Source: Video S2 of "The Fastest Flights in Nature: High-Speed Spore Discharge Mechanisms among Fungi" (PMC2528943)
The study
The authors use ultra-high-speed video microscopy to record spore discharge in four fungi that grow on herbivore or amphibian and reptile dung, compare the measurements with models of air drag, and analyse the fluid that pressurises the spore-shooting cells.

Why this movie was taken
It is the example recording for Podospora anserina, an ascomycete that forms its asci (pressurised cells holding ascospores) inside a flask-shaped fruiting body, the perithecium. Strains F7300 (S−) and F7301 (S+) were crossed on horse dung agar. This is unstained, transmitted-light greyscale imaging through a microscope, in one narrow panel of 128 by 16 pixels. It was recorded at 250,000 frames per second, so 4 µs per frame if the frames are consecutive. The frames shown have no printed clock or scale bar. A dark object sits at the right edge; the paper does not label it in this movie.

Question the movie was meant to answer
How do the spores leave the fruiting body and move through the air just after release, and how fast?

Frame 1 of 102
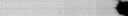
The dark, opaque body at the edge of the field is probably the tip of a *Podospora anserina* perithecium, its melanised neck blocking the transmitted light; the paper does not label it here. In this species, asci develop inside that flask, each usually holding four large ascospores that carry sticky appendages. Work on ascomycetes indicates that an ascus accumulates osmolytes, draws in water and builds turgor against its elastic wall. A ripe ascus stretches up the neck canal until its tip reaches the pore (ostiole), opens, and the recoiling wall and expelled sap drive the spores out; the emptied ascus then withdraws and another can take its place. For a coprophilous fungus, the shot has to carry spores off the dung and onto plants that herbivores will eat. Because objects this small are slowed strongly by air, a high launch speed buys only a short range, and 4 µs frames are meant to catch the spores before drag takes much of it.

At this moment the system appears to be at rest before discharge: the air ahead of the tapered tip holds no spores or droplets. A small point projects from the tip, possibly a neck hair or an emerging ascus apex, but one frame cannot distinguish them. Turgor itself is invisible here.

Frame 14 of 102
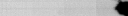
The perithecium has probably begun to discharge: a blunt, opaque bulge now pushes out at the tip. Before this, the system was not fully at rest. From frame 1 to frame 12 the dark point of the tip crept outward by a small, steady amount while its flanks stayed fixed; then, if the frames are consecutive, it jumped forward within 8 µs. The creep fits material under pressure easing through the pore, perhaps an ascus apex, before it gives way. In another perithecial fungus, mature asci extend through the ostiole before discharge (PMC5496914), but growth up the neck by water uptake would be far too slow to make the jump. The jump fits sudden release of stored pressure through an opening ascus apex. The emerging material could be the leading spore or spores coated in sap, the apex itself or sap alone. It is still joined to the dark tip, and the air ahead is empty, so nothing is in free flight yet and no launch speed can be read.

The faint outermost point noted earlier stays in place, so it may be a fixed structure such as a neck hair. The dark point behind it moves, which favours an emerging ascus apex for that part.

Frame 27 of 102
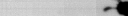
The ascus is now driving dark material clear of the perithecium tip, but a thin strand still ties it back. A first, translucent curved film appeared at the tip and swept off sideways within about 16 µs, leaving the tip blunt again. It may be a sheet of expelled sap or thin ascus wall, so the leading spore had probably not yet emerged when the first bulge appeared.

A second protrusion then emerged and, within about 24 µs, became an opaque body ahead of the tip. This is probably an ascospore or a spore group, pushed out by ascus pressure. Its outline went from rounded to elongated and then tilted, which fits tumbling, though sap stretching around it could also contribute. The strand is probably mucilaginous spore appendage or drawn-out sap. The front advanced about half as far in the last 8 µs as in the 8 µs before. Pull from the strand or the tilt could explain that; air should need around a millisecond to slow a spore tens of micrometres long, so drag is an unlikely cause. No free-flight speed can be read yet.

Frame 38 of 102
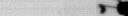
The ascus is feeding spores out one after another, and three bodies have now left the pore. The first, still strung to the perithecium tip, lost nearly all its speed between frames 27 and 36 while rounding up, either by turning end-on or as stretched sap drew in. Pull from the strand is the likeliest brake, since air acts too slowly.

A second, slimmer body emerged along the strand at frames 31–32, about 40 µs after the first, and moved out slowly. Before it reached the first, a third, bulkier body pushed from the pore at frames 35–36. This third body moves several times faster: it runs over the second within about 4–8 µs, and by frame 38 all three lie in a bent, overlapping clump with the third at the front. Pressure was therefore still driving material out, and the later body left faster than the two before it.

The first body is now more likely a single spore than a group. The slim second body could be another spore or a bead of sap. A strand still reaches the perithecium, so nothing is yet free; whether more will follow is unclear.

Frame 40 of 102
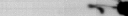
The third body, probably a spore, has shot past the first two and now leads, while the ascus is starting to push out a fourth. The leader's front advances by nearly equal steps, most of a body length per frame. It is still strung to the perithecium, however, so this is not yet a free-flight speed.

The first spore barely moves; its own tether and contact with the passing bodies probably hold it back. A dark bridge stretches from it toward the leader. The slim second body was overrun at this place, so the thick part of the bridge next to the first spore is probably that body, strung out with sap or appendage mucilage rather than sap alone. The leader is therefore pulling away from two slower bodies while still joined to them, which makes a compact cluster unlikely unless the bridge holds.

At frame 40 the strand thickens into a dark body at the tip, most likely another spore, though a sap bead is possible. Pressure probably still remains in the ascus.

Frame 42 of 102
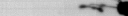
The ascus has ejected a fourth body, probably another spore, so pressure was still pushing material through the pore. The dark swelling at the perithecium tip comes clear within 4 µs, gains speed as it leaves, and by frame 42 lies alongside the stalled first spore, covering well over one and a half times the leader's distance in the last step. It looks slimmer and fainter than the first spore and the leader, so a large sap bead remains possible. With the first spore, the slim second body and the leader, it makes four ejected bodies, the number of spores in most *P. anserina* asci (PMC2441463).

The leader is slowing, by about a fifth compared with the preceding steps, as the bridge behind it stretches. The first spore's rear hardly moves while its front end is drawn out, and a separate dark swelling, most likely the second body, now stands clear of it along the bridge. The leader is probably giving up momentum as it pulls this slower body along; gathering of sap into a bead is an alternative. A second strand joins the fourth body to the leader and back to the perithecium, so none is clearly free yet.

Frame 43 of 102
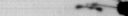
The fourth body is overtaking the first spore and closing on the leader, moving a little over twice as far as the leader in this 4 µs step. It left the pore faster than the bodies before it, and it has not had to haul slower ones behind it. It still draws a thin strand from the perithecium tip, now longer and nearly straight, with no new swelling at its base, so no fifth body is visibly emerging.

The leader advances about half a body length and has lost roughly a third of the speed it had four frames earlier. Over the same time the second body on the bridge has picked up speed and now moves almost with the leader. That is what is expected if the bridge passes momentum backward from the leader, braking it. Air is an unlikely brake, because spores this size should take far longer than tens of microseconds to slow in it. The first spore creeps forward and keeps falling behind, so the stretching is now concentrated between it and the second body, where sap or appendage mucilage seems to yield.

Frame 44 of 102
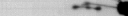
The fourth body, probably a spore, has cleared the first and drawn level with the second on the bridge, again covering about twice the leader's distance in 4 µs. It shows no sustained slowing although its strand to the perithecium keeps lengthening and stays straight. That strand, probably sap or appendage mucilage, therefore seems to stretch or pay out without measurable braking. No new swelling marks its base, so another spore is still not visible at the pore.

The first spore only creeps forward, but it has swung from a tilt to nearly in line with the bridge and looks rounder. Tension on its front end would turn it this way, so the bridge probably still transmits some force, though too little to bring it up to the leader's speed; tumbling carried over from ejection is an alternative. The second body moves almost with the leader, so the gap to the first spore keeps widening. A faint link still runs from the fourth body toward the leader, which could couple them if it catches up.

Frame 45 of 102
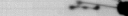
The fourth body, probably a spore, has passed the second and is closing on the leader, again covering a little over twice the leader's distance in 4 µs. The strand to the perithecium lengthens and stays straight without visibly braking it, so this sap or mucilage still stretches or pays out easily. Its path diverges slightly from the leader's, so it looks set to pass alongside. A short, smudged link still joins the two; it should be slack while the gap closes and would pull on the leader only after an overtake.

The first spore advances less than half as far as the leader and has tilted again. That weakens my suggestion that bridge tension had swung it into line; tumbling fits better, although an off-centre pull could also turn it. The second body keeps the leader's pace while the bridge behind it lengthens and fades, probably thinning toward rupture, but no clear break is visible. No new swelling appears at the pore.

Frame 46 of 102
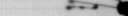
The fourth body, probably a spore, has nearly drawn level with the leader, covering about two and a half times the leader's distance in 4 µs. Its path keeps diverging, so the two are passing side by side rather than colliding. The leader holds its line, and its earlier slowing is levelling off. Only a faint smear remains between the two, so their link is probably thin or breaking and transmits little force. The fourth body now touches the edge of the recorded strip, so losing sight of it next would not mean it had stopped. Its strand to the perithecium remains unbroken and straight, still without visible braking.

The second body keeps a nearly constant distance behind the leader, so the pair moves almost as one unit while the faint bridge to the first spore lengthens. The first spore is slowly gaining speed, now covering a little over half the leader's distance against about a quarter three frames ago. Since it is already outside the ascus, something must be pulling it, most likely that bridge, so it has not stopped transmitting force. The spore tilts further, its upper end now meeting the fourth body's strand in projection. Sticky contact could help turn it, but the strand shows no kink, so continued tumbling is equally plausible. No new spore shows at the pore.

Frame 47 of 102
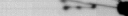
The fourth body, probably a spore, has now overtaken the leader, covering about two and a half times the leader's distance in 4 µs. The leader and the second body keep their pace and spacing, so no tow from the fourth body is evident. Any remaining link is still slack, too compliant or already broken. The edge of the strip now cuts into the fourth body. Its strand to the perithecium stays continuous and straight, again without obvious braking.

If the visible bodies are near 35 µm long (the dark spore cell reaches up to 38 µm in the *P. anserina* complex, PMC7565071), the leader moves at a few metres per second and the fourth body at around ten. Without a scale bar this is only a rough estimate.

The first spore still advances at a little over half the leader's pace. Its upper end still meets the strand in projection. Drag from the sliding strand could help it along, but the strand shows no clear kink to confirm contact. No further spore appears at the pore.

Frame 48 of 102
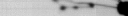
The strand trailing the fourth body, probably a spore, is losing its straight, continuous form. It now bends where it meets the first spore, and ahead of that bend it sags, then fades to a faint trace toward the fourth body. It is probably thinning toward rupture at its leading end, though part of that stretch lies near the strip's edge, so a break is not certain. Liquid sap or mucilage would neck this way when stretched faster than it can flow. The fourth body still covers about two and a half times the leader's distance, so the strand is not measurably braking it.

The first spore has shifted toward the strand while advancing about two-thirds as far as the leader. The new bend supports sticky or capillary contact, which I could not confirm before; the still-straight segment behind it may now tether this spore to the perithecium. Leader and second body keep their pace and spacing, and no fifth body appears at the pore.

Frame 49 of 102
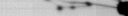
The first spore is being carried up to speed. It advances nearly as far as the leader in this 4 µs, after roughly half and then two-thirds as far in the previous steps, so its gap to the second body has almost stopped widening. It also shifts further sideways onto the strand. A spore already outside the ascus can speed up only if something pulls it. The bridge to the second body probably accounted for its slow early gain, but the sharper gain now, with the sideways shift, points to the strand drawn forward by the fourth body, gripping it through sticky mucilage or a sap film.

The strand ahead of this spore now runs straighter, and its dark section reaches further forward, so it probably has not ruptured as I suspected. The segment back to the perithecium stays straight, but my suggestion that it tethers this spore looks weak, as no braking shows. The fourth body, probably a spore and increasingly cut off by the strip's edge, covers a little over twice the leader's distance. No fifth body appears.

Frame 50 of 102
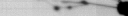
The first spore is still gaining speed and now outpaces the leader, covering about a third more ground in this 4 µs, so its gap to the second body has begun to close. A slack bridge to a slower body should not pull it past that body's speed unless it recoils elastically. The spore also shifts away from the bridge's line and further sideways with the strand, which strengthens the case that the strand is dragging it through sticky mucilage or sap.

The front of the strand's dark section advances about as fast as the fourth body, probably a spore, while the first spore covers about half that distance. The strand therefore probably slides past this spore or stretches ahead of it, passing on only part of the fourth body's momentum. Only a faint trace of the fourth body remains at the strip's edge, so its pace is now uncertain. Leader and second body keep their pace and spacing, the strand back to the perithecium stays straight, and no fifth body appears.

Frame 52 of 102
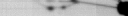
The strand is still carrying the first spore along. This spore now covers about 1.6 times the leader's distance per 4 µs, up from about one and a third to one and a half. It is still gaining, but by smaller amounts, so the pull may be weakening, although the strip's edge now cuts into the spore and makes this uncertain. It is closing on the second body. Their bridge shortens without breaking and looks more distinct, so this sap or mucilage has survived the earlier stretching.

Ahead of the spore, the strand stays continuous at frame 51, but by frame 52 a dark patch lies beyond a paler gap. Liquid thinning between beads would look like this, as would part of the strand curving out of the strip.

A faint line now runs from the leader's front toward where the fourth body left. Their link may therefore have survived the overtake, contrary to my suggestion that it was breaking, but it is too compliant to change the leader's pace. The strand to the perithecium stays straight, and no fifth body appears.

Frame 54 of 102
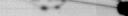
The first spore is still being pulled faster, from about 1.6 to nearly twice the leader's speed over these two 4 µs steps, although the strip's edge cuts away more of it each time and makes the exact pace uncertain. The strand's pull has therefore probably not ended. The spore's bridge to the second body shortens and bows by frame 54, as slack sap or mucilage would, so the second body is probably neither towing nor holding it back.

Ahead of it, the strand has separated into patches that move at different speeds. The farther one travels at a little over twice the leader's pace, close to the fourth body's last measured speed, and the nearer one keeps closer to the first spore's pace. This graded motion is what a liquid thread stretched between a fast and a slower body would show as it thins, though a curved strand partly outside the strip could look similar.

The leader and second body keep their pace and approximate spacing. The faint line at the leader's front persists and lengthens without visibly speeding it up. The visible strand to the perithecium remains straight, and no fifth body appears at the pore.

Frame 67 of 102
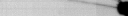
The projectiles have left the recorded strip still coupled, and momentum is passing between them through their links. The first spore, already beyond the strip's edge, has probably overtaken the second body: their bridge swings from trailing behind the second body to reaching sideways by frame 56 and slightly ahead by 58. As the pull turns forward, the second body gains well over half again in speed, veers toward that edge and halves its gap to the leader. It stays compact as its bridges fade. That, with its separate exit from the pore, makes it more likely a slim or end-on spore than a sap bead, so the ascus has probably shot all four spores of a typical *P. anserina* ascus.

The leader also gains about a quarter in speed between frames 54 and 59 and then holds it, drifting toward the same edge. The gain starts as the faint line at its front points toward the faster fourth body, so that link, or the others, may at last be towing it. It shows no air braking, as expected if drag needs much longer. Its changing outline fits tumbling, although blur also increases.

The strand remains anchored at the perithecium but pales, most at its far end, without snapping back. This fits thinning sap or mucilage. Nothing further emerges from the pore.

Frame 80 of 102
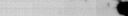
The sap jet behind the projectiles has broken into droplets, ending the visible link to the perithecium. Gaps open first at the far end by frame 69, spread toward the pore by 73, and leave separate beads by 76, a span of about 28 µs. Surface tension pinching a thin liquid column fits this well: stretching by the departing spores probably delayed the breakup, and the pinching took over as the column thinned. This favours fluid ascus sap over a mucilaginous spore appendage, which I had left open; an elastic thread should snap back instead. In the same study's *Ascobolus* movie, the trailing sap column also pinches off round drops.

Droplets farther out travel faster, so the column was probably still being drawn out when it broke, each piece keeping much of its own momentum. The piece nearest the pore hardly advances; it bends, then contracts into a compact drop. Tension before pinch-off probably held it back.

With the jet gone, the dark point of the perithecium tip lies slightly behind where it stood before discharge, by roughly an eighth of a spore length, and the flanks have drawn back a little too. This fits a spent ascus apex withdrawing and the neck relaxing, though loss of sap from the pore could contribute. No further spore or sap emerges, so the ascus has probably spent its pressure.

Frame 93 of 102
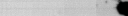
The last sap near the pore is separating into drops with different speeds, while the ascus adds nothing more. By frame 82, the remnant that had contracted into a compact drop resolves into two: a larger, darker drop and a fainter satellite, clearly apart by 84. Capillary pinch-off probably made them, although two pieces overlapping in projection could look similar.

The satellite then moves outward a little over five times faster than the larger drop, which drifts slowly outward and sideways. The larger drop holds its speed, while the satellite begins to slow slightly, as the smaller of two drops in air should. The larger drop's slowness is therefore probably not drag; it inherited little forward momentum when the column broke. A faster drop farther out leaves the strip by frame 84.

The faint projection at the pore is the one present before discharge, not leftover sap. Behind it, the dark point of the tip is creeping outward again after its retraction, while the flanks stay still. Residual sap gathering at the pore or the neck recovering its shape could do this; the movie cannot tell which.

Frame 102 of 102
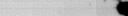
The discharge has finished, and the last two sap drops are coasting on the momentum they had when the jet broke up, the smaller one now visibly slowed by air. Since the drops separated, the fainter satellite has lost nearly a fifth of its outward speed, though it still moves about five times faster than the larger drop. That rate corresponds to a stopping time of roughly a quarter of a millisecond, as expected from air drag on a water drop about 10 µm across. The larger drop keeps its outward speed and moves sideways slightly faster than it moves outward; the strip's edge now cuts into it. Its slowing should be weaker because it looks bigger, so failing to detect it is no surprise.

Drag is therefore already measurable on the smallest projectile here, but heavier spores should need around a millisecond, so for them it would limit range mostly beyond this recording.

The dark point of the perithecium tip has nearly stopped its slow outward creep and remains behind its pre-discharge position. No further spore, sap or ascus appears. If another ascus is to fire, it would probably first have to extend up the neck, far too slowly to show here.

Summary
In this fungus, ripe asci probably extend up the perithecial neck, open at the pore and use stored turgor to expel spores and sap. Times assume consecutive frames. The tip crept slightly outward until about 44 µs. Material then bulged from it, and a translucent film of sap or ascus wall swept aside. Four bodies left the pore in turn, near 84, 124, 136 and 156 µs, matching the four spores of a typical ascus, although the slim second one could be a sap bead. The first stalled on its tether. The third overran the first two by about 150 µs, and the fourth led by 184 µs. The third slowed by about 40% while pulling the second along, and from about 170 µs the first spore regained speed, later apparently dragged by the fourth body's strand. The visible projectiles left the strip by about 264 µs, still apparently linked. Between 272 and 300 µs the trailing strand broke into droplets, as liquid sap would. The tip had drawn back slightly, and two drops coasted until 404 µs; nothing more emerged, so the ascus had probably spent its pressure.

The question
The movie answers this partly. The ascus released its projectiles one after another, not as one compact packet (frames 21–42). They interacted through sap or mucilage, tumbled and overtook one another (frames 36–58). The third body left at most of a body length per 4 µs, settled at about half, then regained about a quarter of that speed; the fourth moved about twice as fast or more (frames 42–50). If spores are about 35 µm long, the settled leader and the fourth body move at roughly 4–5 and 10–12 m/s; without a scale bar, these are only estimates. The speed changes come too fast for air drag on spores and follow their links instead. Drag shows only on the smallest sap drop, which lost nearly a fifth of its speed over the last 70 µs or so. The movie cannot show untethered spore flight, final clustering or landing, because the spores leave the narrow strip first.

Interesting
The third and fourth bodies left several times faster than the first two. Pore resistance may fall once the first spores pass, or early tethers may brake them. I am confident of the speed difference within this shot, but not of its cause. Calibrated, wider recordings of many shots could relate speed to ejection order.

Momentum seems to pass along the threads: the leader slowed as the body behind it sped up, and the stalled first spore rose from under a third to nearly twice the leader's pace beside the fourth body's strand. This may help spores travel together. The accelerations are clear; the towing is probable. Two-view filming, or mutants with defective appendages or mucilage, could test it.

The strand lasted over 100 µs, then beaded without snapping back. Water threads a few micrometres wide can pinch off sooner, so stretching, viscosity or dissolved polymer may have delayed rupture. Liquid behaviour is likely; composition is unknown. Measuring strand thinning alongside the viscosity and surface tension of collected sap would separate these explanations.

